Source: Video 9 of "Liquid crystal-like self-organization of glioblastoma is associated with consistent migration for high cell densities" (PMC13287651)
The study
The authors film established and primary human glioblastoma cell lines in culture (LN229, U138, GBM4, GBM10) and measure how cell density, cell division and the arrangement of neighbouring cells relate to migration.

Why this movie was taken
It is one of a set showing each line as a confluent monolayer without a free edge. This one should be LN229, untreated; the neighbouring file in the set is GBM10, and that cannot be fully excluded. Single panel, phase contrast, no fluorescent marker, so grey levels are not a reporter. Cells were seeded at 450,000 per well of a 12-well plate and imaged from 24 h later at 37 °C and 5% CO2. In these experiments images were taken every 3 min for 60 h; the movie's own frame interval is not stated and no clock or scale bar is evident. The full field is about 0.29 mm².

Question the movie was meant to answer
How do cells in a confluent layer move, divide and orient relative to their neighbours over time, and does any collective pattern appear or not?

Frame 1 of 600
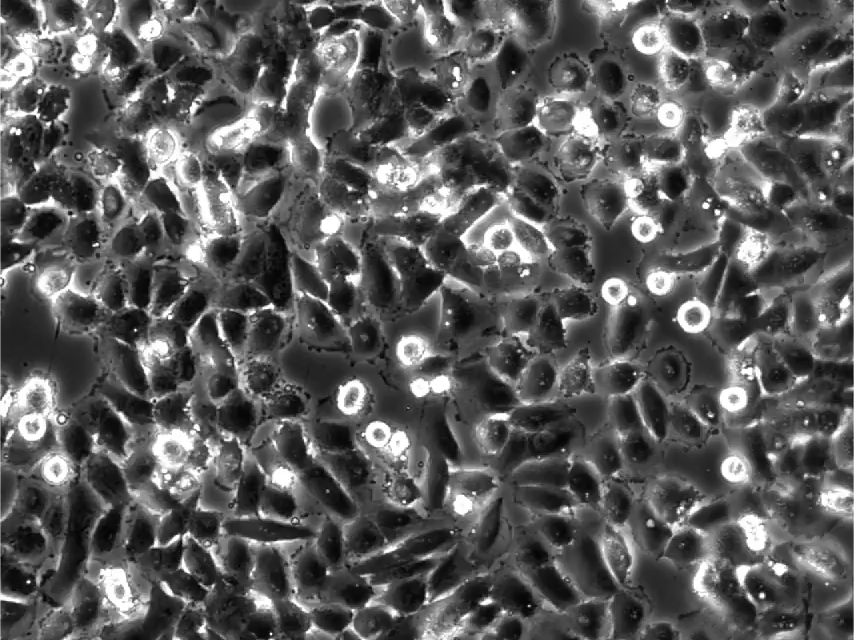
These glioblastoma cells, probably LN229, form an almost closed layer in which each cell grips the dish through adhesions, pushes out actin-driven protrusions and pulls its body along by actomyosin contraction. Unlike a tight epithelium, glioma cells generally hold one another weakly, so neighbours can slip past each other. When crowded they also steer one another by physical exclusion: elongated cells tend to line up, and divisions add bodies that push on the packing. The experiment asks whether these local interactions build shared orientation or flow without a free edge to migrate into.

At the start the layer is dense but not sealed, and several cell-free pockets still give bordering cells room to spread. Most cells are flat and polygonal or short ovals pointing in mixed directions; only small groups of spindle-shaped cells in the lower middle lie side by side, so order is local at most. Many cells bordering gaps have scalloped, dark-beaded margins, probably small ruffles or adhesive contacts. Scattered round, phase-bright cells have little visible spread area; some are probably in mitosis, but loosely attached or dying cells look similar, and the irregular bright clumps are more likely dead cells and debris. Later re-spreading as two daughters would identify the dividers. Movement cannot be judged from one frame.

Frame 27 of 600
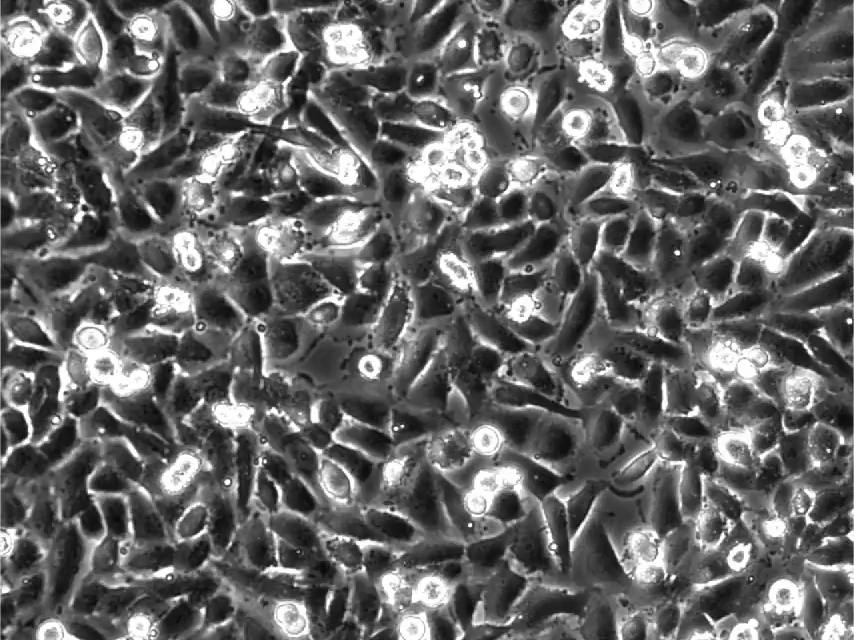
The cells are closing the remaining gaps by spreading and crawling into them, even without a free edge. The pocket at the left margin has filled and the large central one has shrunk to a small remnant. The cells around the central pocket advance on broad, thin lamellae from several sides, with the dark beads still lining these gap-facing margins. That supports reading the beads as ruffles or contacts of an active edge, probably driven by actin polymerization and new adhesion.

Cells bordering the pocket also change shape and neighbours, so the layer still rearranges rather than jamming. One rounded cell at the pocket's upper left border becomes a tight bright pair, probably a division, although its daughters cannot be followed clearly as they spread. Higher up, round cells gather into a grape-like cluster; being weakly attached, they may simply be swept together, and some may be dying.

Elongated cells form small parallel groups, but these groups point in different directions, so no field-wide order or flow is apparent yet.

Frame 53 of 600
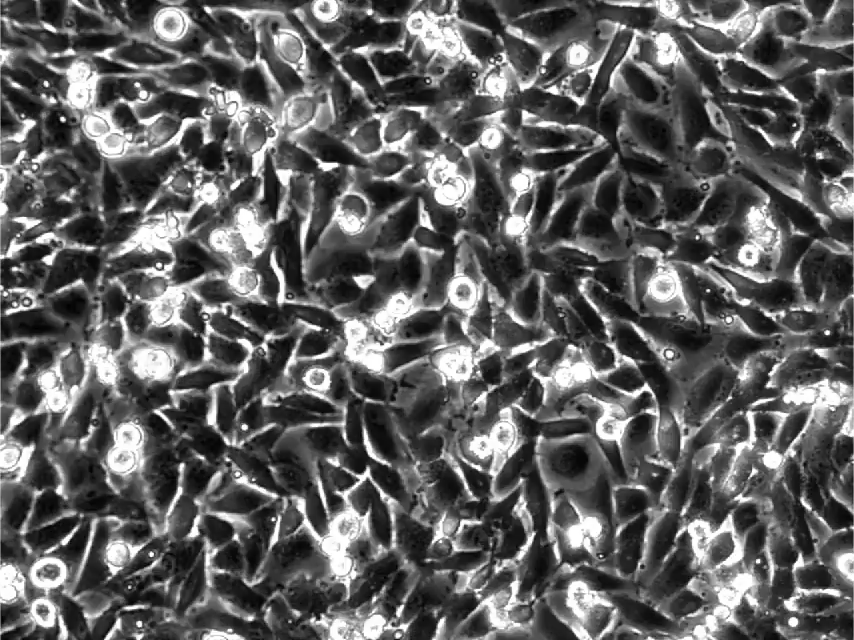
The layer has closed most of its original gaps but stays fluid, with the cells still exchanging neighbours rather than locking together. The large central pocket disappears early in the interval, yet thin, pale areas persist or appear elsewhere, including one right of centre. Local crawling and pulling therefore probably keep redistributing cell area.

More cells are now slender and tapered, as expected if crowding squeezes moving cells into narrow tracks. Just above centre, steep spindle cells gather side by side, then partly lose that arrangement. Local alignment thus forms but does not yet last, and other small groups still point in different directions.

One very broad, large-nucleus cell in the lower right stays almost in place while its neighbours change; it may be polyploid and strongly adherent. The grape-like cluster breaks into smaller groups, so it was a loose gathering. Some of its cells may have re-spread or moved away, but their fates cannot be traced.

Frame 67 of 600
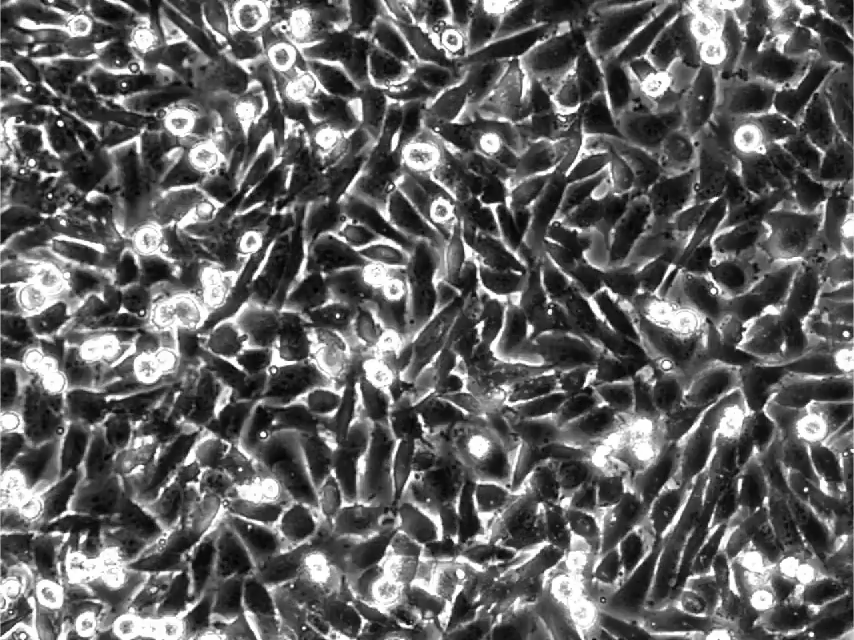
The layer is beginning to hold local alignment for longer. In the lower right, slender cells gather into a stream of parallel neighbours that persists and lengthens through the interval. A second steep bundle, left of centre, assembles from near-vertical spindles and tilts into a similar slant, while a long cell that had lain across its lower end drops out of sight. Crowding probably makes side-by-side packing the easiest fit, with weak adhesion letting cells slide into register. Shared axis does not yet mean shared direction, since cells in a stream could move either way. Most cells between the bundles still point elsewhere.

Division continues: just above the left bundle, one round cell becomes two touching bright cells that separate slightly, though I cannot follow their spreading. The broad, large-nucleus cell holds its place early on, then can no longer be identified, so its apparent anchoring was temporary, or neighbours now overlap it.

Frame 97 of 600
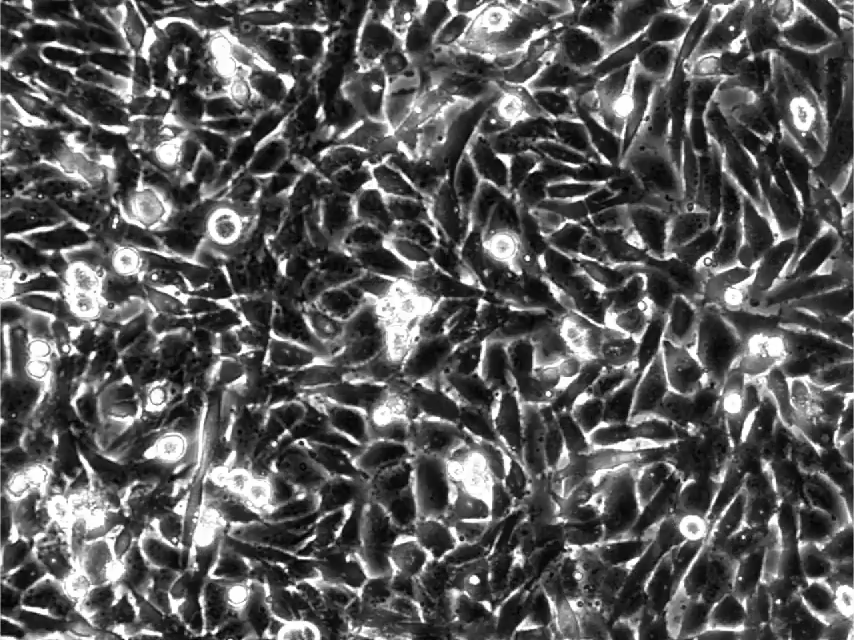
The crowded layer keeps remodelling its alignment, so order is patchy and unequal in lifetime. The slanted stream in the lower right survives, though its outlines change as cells within it shift. The left bundle no longer holds its former site, where shorter, mixed-direction cells now lie; aligned cells lie farther up instead, but I cannot tell whether they moved there or newly lined up. Parallel groups also form in the upper left and upper right, along different axes. This fits local steering by contact, without one field-wide direction.

Left of centre, one round cell splits into two daughters that first separate, then touch again, lose brightness and flatten into the layer. This is the clearest division so far, and probably returns two spreading cells to a tight space. Farther down, a spindle lengthens into a very thin, steep cell crossing its neighbours' axes, perhaps squeezed between or over them. Bright cells at centre thin to a few and then gather again, so the cluster's membership probably changes; some may be loose or dying, others dividing.

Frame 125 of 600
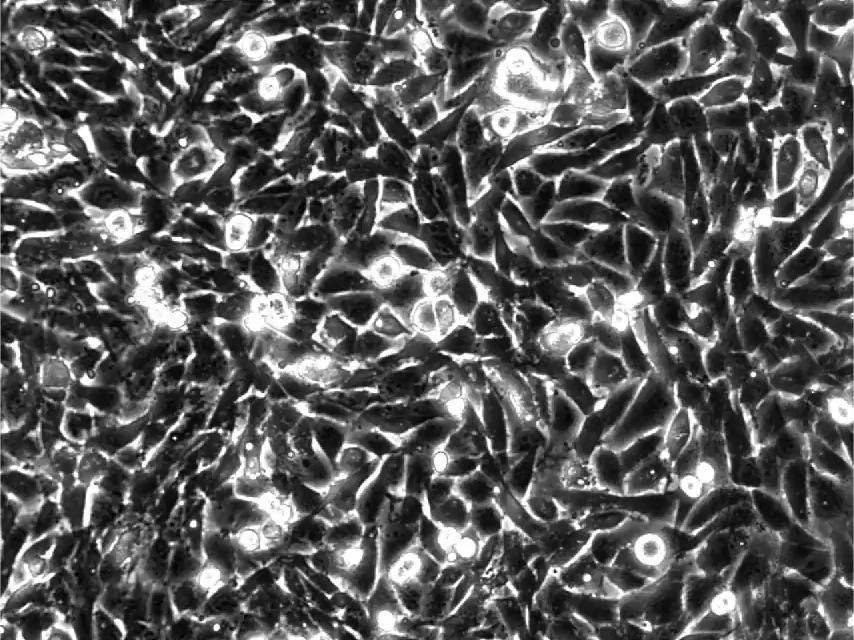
The cells are building a new patch of alignment in the lower left while older order loosens, so the pattern is still turning over. The thin, steep cell that crossed its neighbours' axes tilts into a slant and becomes less distinct. Slender cells collect alongside it, and a broader band of slanted spindles then replaces the mixed packing there. Contact steering could produce this if each cell slides until it fits along its neighbours, but I cannot tell whether the long cell seeded the band or was turned with it.

In the lower right, the once-persistent stream loses its coherence; broader, polygonal and curved cells now interrupt it, so crowding has not locked it in place.

The central bright cluster breaks into smaller groups, while another gathers near the top, consistent with weakly attached cells being carried or drifting together. Round cells and touching pairs keep appearing, some probably dividing, but none can be followed clearly to two spread daughters.

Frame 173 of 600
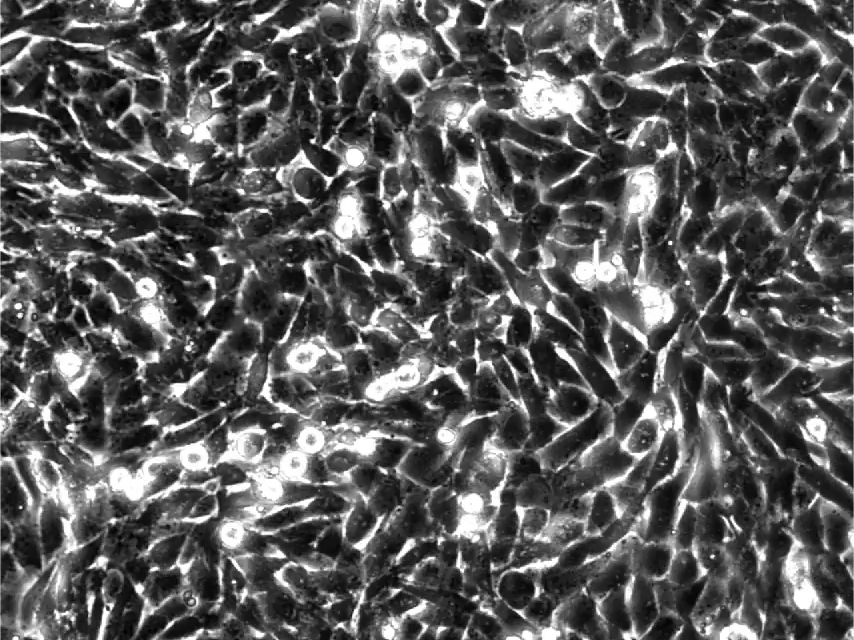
The glioblastoma cells are now extending local order into larger patches, with neighbouring patches meeting at an angle. In the right half, spindle cells gather into converging streams midway through the interval. By its end, slanted cells right of centre meet a steep stream that curves up from the lower middle. In the upper left, slender cells tilt down toward the centre, then settle into a flatter band. Bending at such junctions resembles a liquid-crystal defect, and probably arises because cells align with whichever neighbours they touch, leaving mismatched axes where patches meet. I cannot tell whether cells flow along these axes.

The lower-left band changes slant repeatedly, so alignment remains fluid even where order grows.

Left of the upper centre, one round cell becomes a touching bright pair in place, probably dividing, and briefly needs less spread area. The clump near the top stays roughly in place but keeps changing shape, and rounded cells now string out along the lower left, perhaps carried there; their fates remain unclear.

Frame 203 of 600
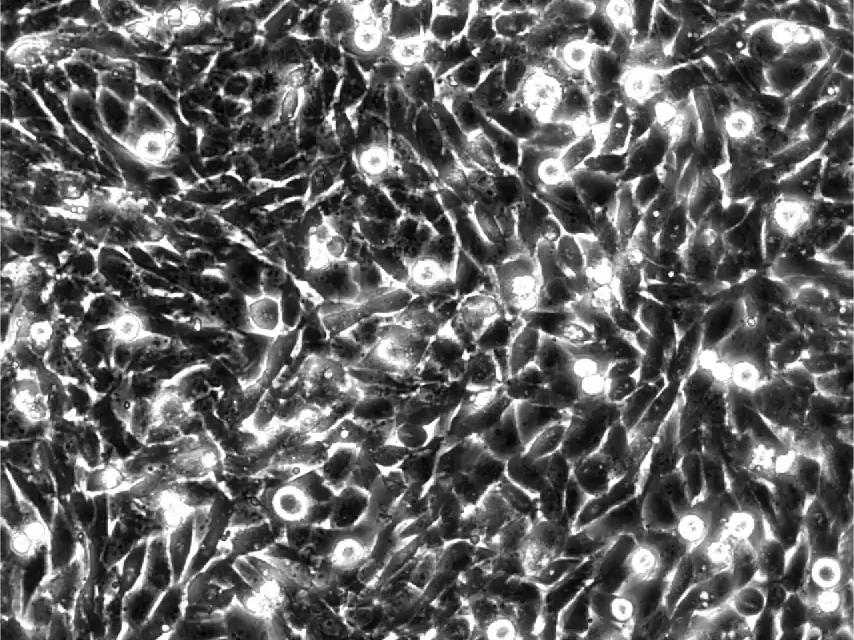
The glioblastoma cells first sharpen, then partly dismantle the angled junction right of centre. Slender cells on its upper-left side lengthen and converge like a fan onto the steep stream. Later that fan is replaced by shorter, broader cells pointing several ways, although parts of the steep stream below persist. Neighbours probably keep steering one another, but crawling, and perhaps cells rounding up, disrupts the packing before it locks. Such a defect-like meeting point therefore seems short-lived. The upper-left band tilts down toward the centre again, so its flatter arrangement was temporary too.

Just above the junction, a round cell elongates, becomes two-lobed and then loses brightness in place. That sequence is probably a division whose daughters re-spread, though their outlines merge with neighbours.

The rounded cells strung along the lower left clump and then thin out, while more appear on the right. Some may be dividing, others drifting or dying. The clump near the top barely moves, so it may be anchored rather than freely drifting.

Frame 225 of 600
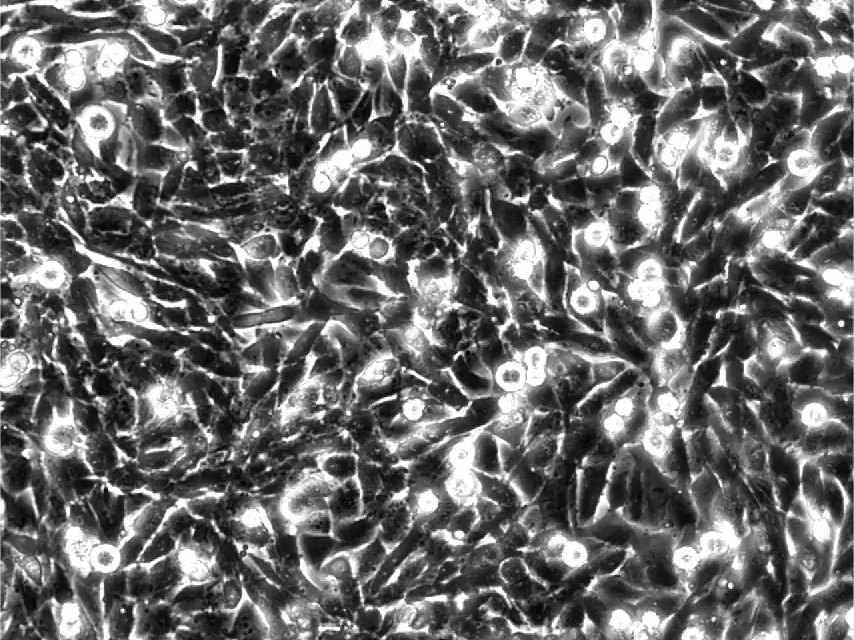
The glioblastoma cells keep dividing inside the crowded layer, and one of them divides abnormally. In the lower left, a round cell clearly wider than the round cell beside it cleaves into three lobes at once, probably a tripolar mitosis. Within about six frames the lobes draw back into one body, which then flattens as a single broad cell. Cytokinesis probably failed and left a polyploid cell, though its nuclei cannot be seen. In heat-stressed gastric and breast cancer cells, cells made polyploid by failed cytokinesis or fusion divide multipolarly more often than bipolarly (PMC6721694). Two round cells nearby split into ordinary touching pairs, and one in the upper left becomes two-lobed and merges into the layer. Rounded cells become more frequent overall.

Right of centre, the steep stream tightens into side-by-side spindles, then breaks into shorter cells while bright, round cells accumulate along it. By the end, slender cells from the left again converge on the junction. Such mismatched axes can therefore re-form after disruption, probably because contact steering continues; rounded cells may interrupt alignment or simply collect there.

The upper clump holds its position but becomes flatter and more granular, consistent with either degeneration or partial re-spreading.

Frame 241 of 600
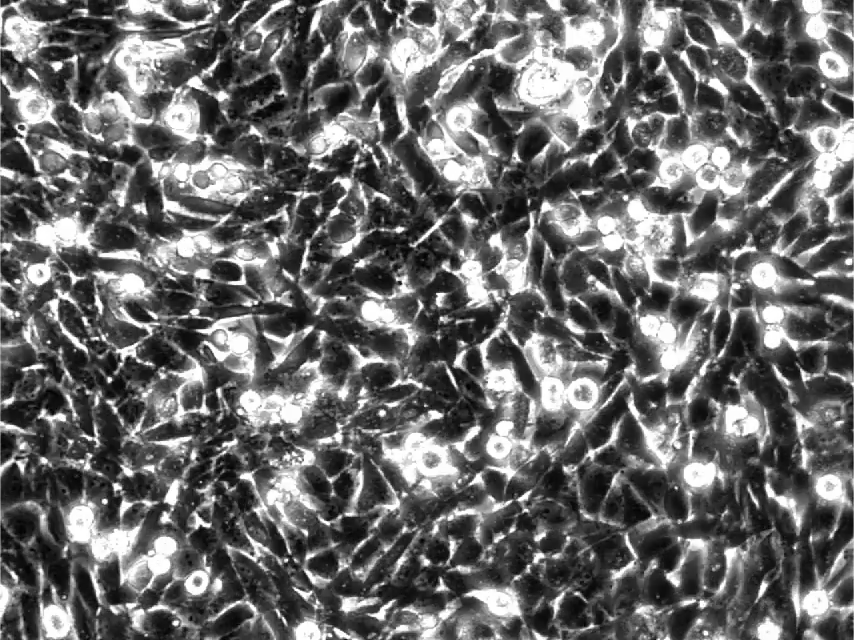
The glioblastoma cells are dividing repeatedly on the right while alignment there reorganizes. One round cell in the upper right becomes a touching pair, then loses brightness and flattens in place; two others nearby follow much the same course, slightly out of step. A fourth has just become a pair at the end. Crowding has clearly not stopped proliferation, and each division briefly frees substrate before the daughters probably reclaim it.

Between these sites, spindle cells converge from several sides on a small centre, like spokes, then become shorter and less orderly, although flat-lying cells to its right and steep ones below still meet at an angle. The fan left of it also breaks up. Divisions may disrupt this packing, but their timing alone cannot show it.

A grape-like group of about five assembles in the upper right, at least partly because one round cell there divides as others lie against it, so such groups need not be only drifting or dying cells. The upper clump becomes compact and bright again, weakening the idea that it was re-spreading.

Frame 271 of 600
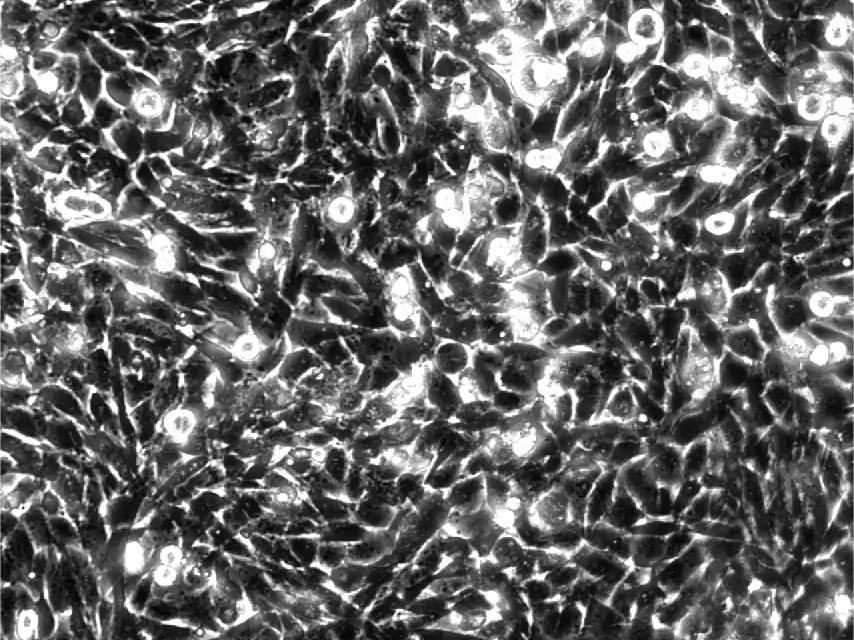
The glioblastoma cells right of centre return to the substrate, and their alignment gives way to shorter, polygonal packing. Large round cells gather at the former junction; one becomes a broad, granular, paler disc in place, then merges with its neighbours, probably by re-spreading. Another becomes two-lobed just below before losing its bright outline, consistent with division, though I cannot follow its daughters. Most round cells also disappear from the lower right, while many remain higher up. Recovered adhesion probably crowds out the spindle shapes, but some round cells may simply have moved.

A dark, tapered cell briefly wedges between those neighbours, then vanishes, so even this dense packing yields locally. Left of centre, cells enclose a triangular patch beside a spindle fan, but the arrangement loosens; slanted upper-left cells and steep lower-right cells remain in separately oriented groups.

The upper clump swells into a rimmed, rounded body, briefly paler around bright contents, then irregular again. Degeneration or a cell-in-cell structure could explain this.

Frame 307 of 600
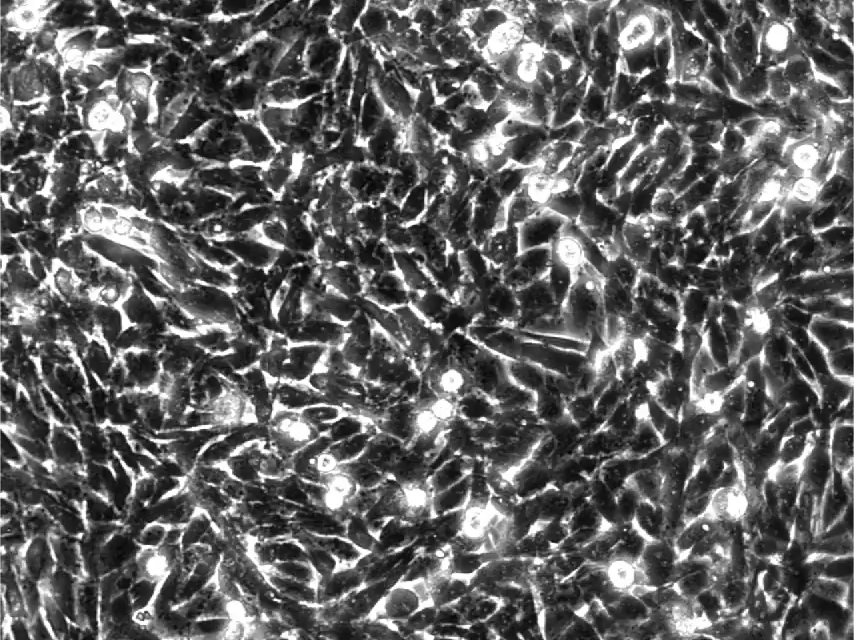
The glioblastoma cells right of centre rebuild elongated packing soon after it had given way to polygons, so polygonal crowding there was not an endpoint. A thin, steep cell lengthens among them and holds its place for much of the interval. Below it, flat-lying spindles sharpen almost at right angles, renewing the mismatch of axes. By the end the steep cell is no longer distinct, and a round granular cell sits near its former upper part; it may have rounded up, or another cell may have moved in. Higher up, short slanted cells settle into a parallel patch that holds to the end of the interval, probably by contact steering.

Fewer round cells remain in the upper right, while more appear in the lower middle, where one becomes a touching pair in place, probably dividing. Farther right, two round cells become a group of about four, by division or gathering, before the group strings out and thins. The upper clump loosens and spreads, then only separate bright bodies remain nearby, so I can no longer follow it.

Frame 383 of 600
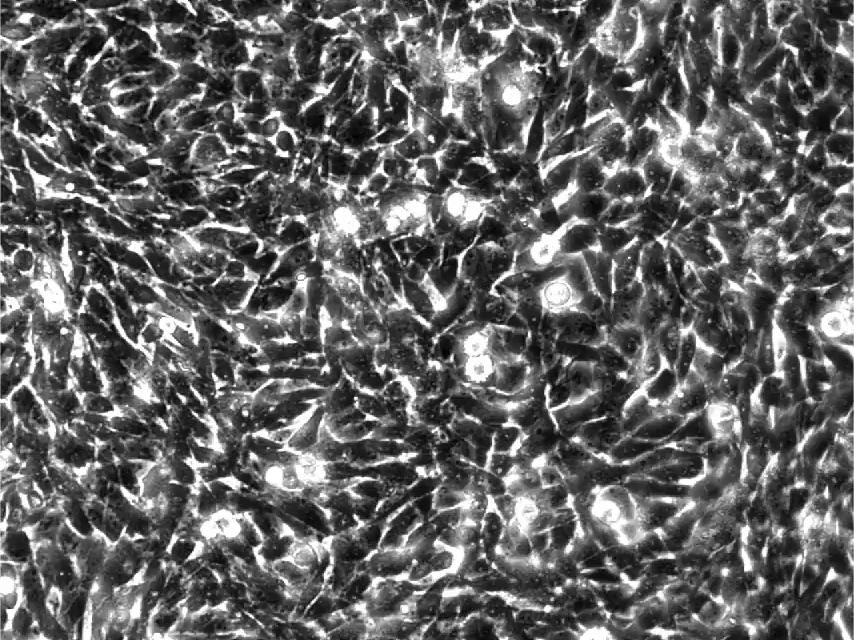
The glioblastoma cells now sustain one slanted domain on the left while order on the right keeps melting and re-forming. From the upper left toward the centre, spindle cells keep a shared slant throughout, even as round cells gather within this band and then mostly disappear. Established alignment can thus survive local rounding, probably because neighbours steer returning or incoming cells back into register.

Right of centre, the flat spindles are lost early and compact polygonal cells take over; flatter alignment later appears lower down. In the upper right, cells converge like spokes, become a steep bundle, then shorten again. The short-celled parallel patch has also dissolved.

In the upper left, cells curve around a round group until it fades; the group may have re-spread or left. Two touching bright cells newly appear near the centre, possibly dividing. Cells now shift only about half as far per frame as at the start of the movie, and those higher up look smaller and tighter. Both are consistent with rising crowding, although a slower medium-related decline in motility would look the same.

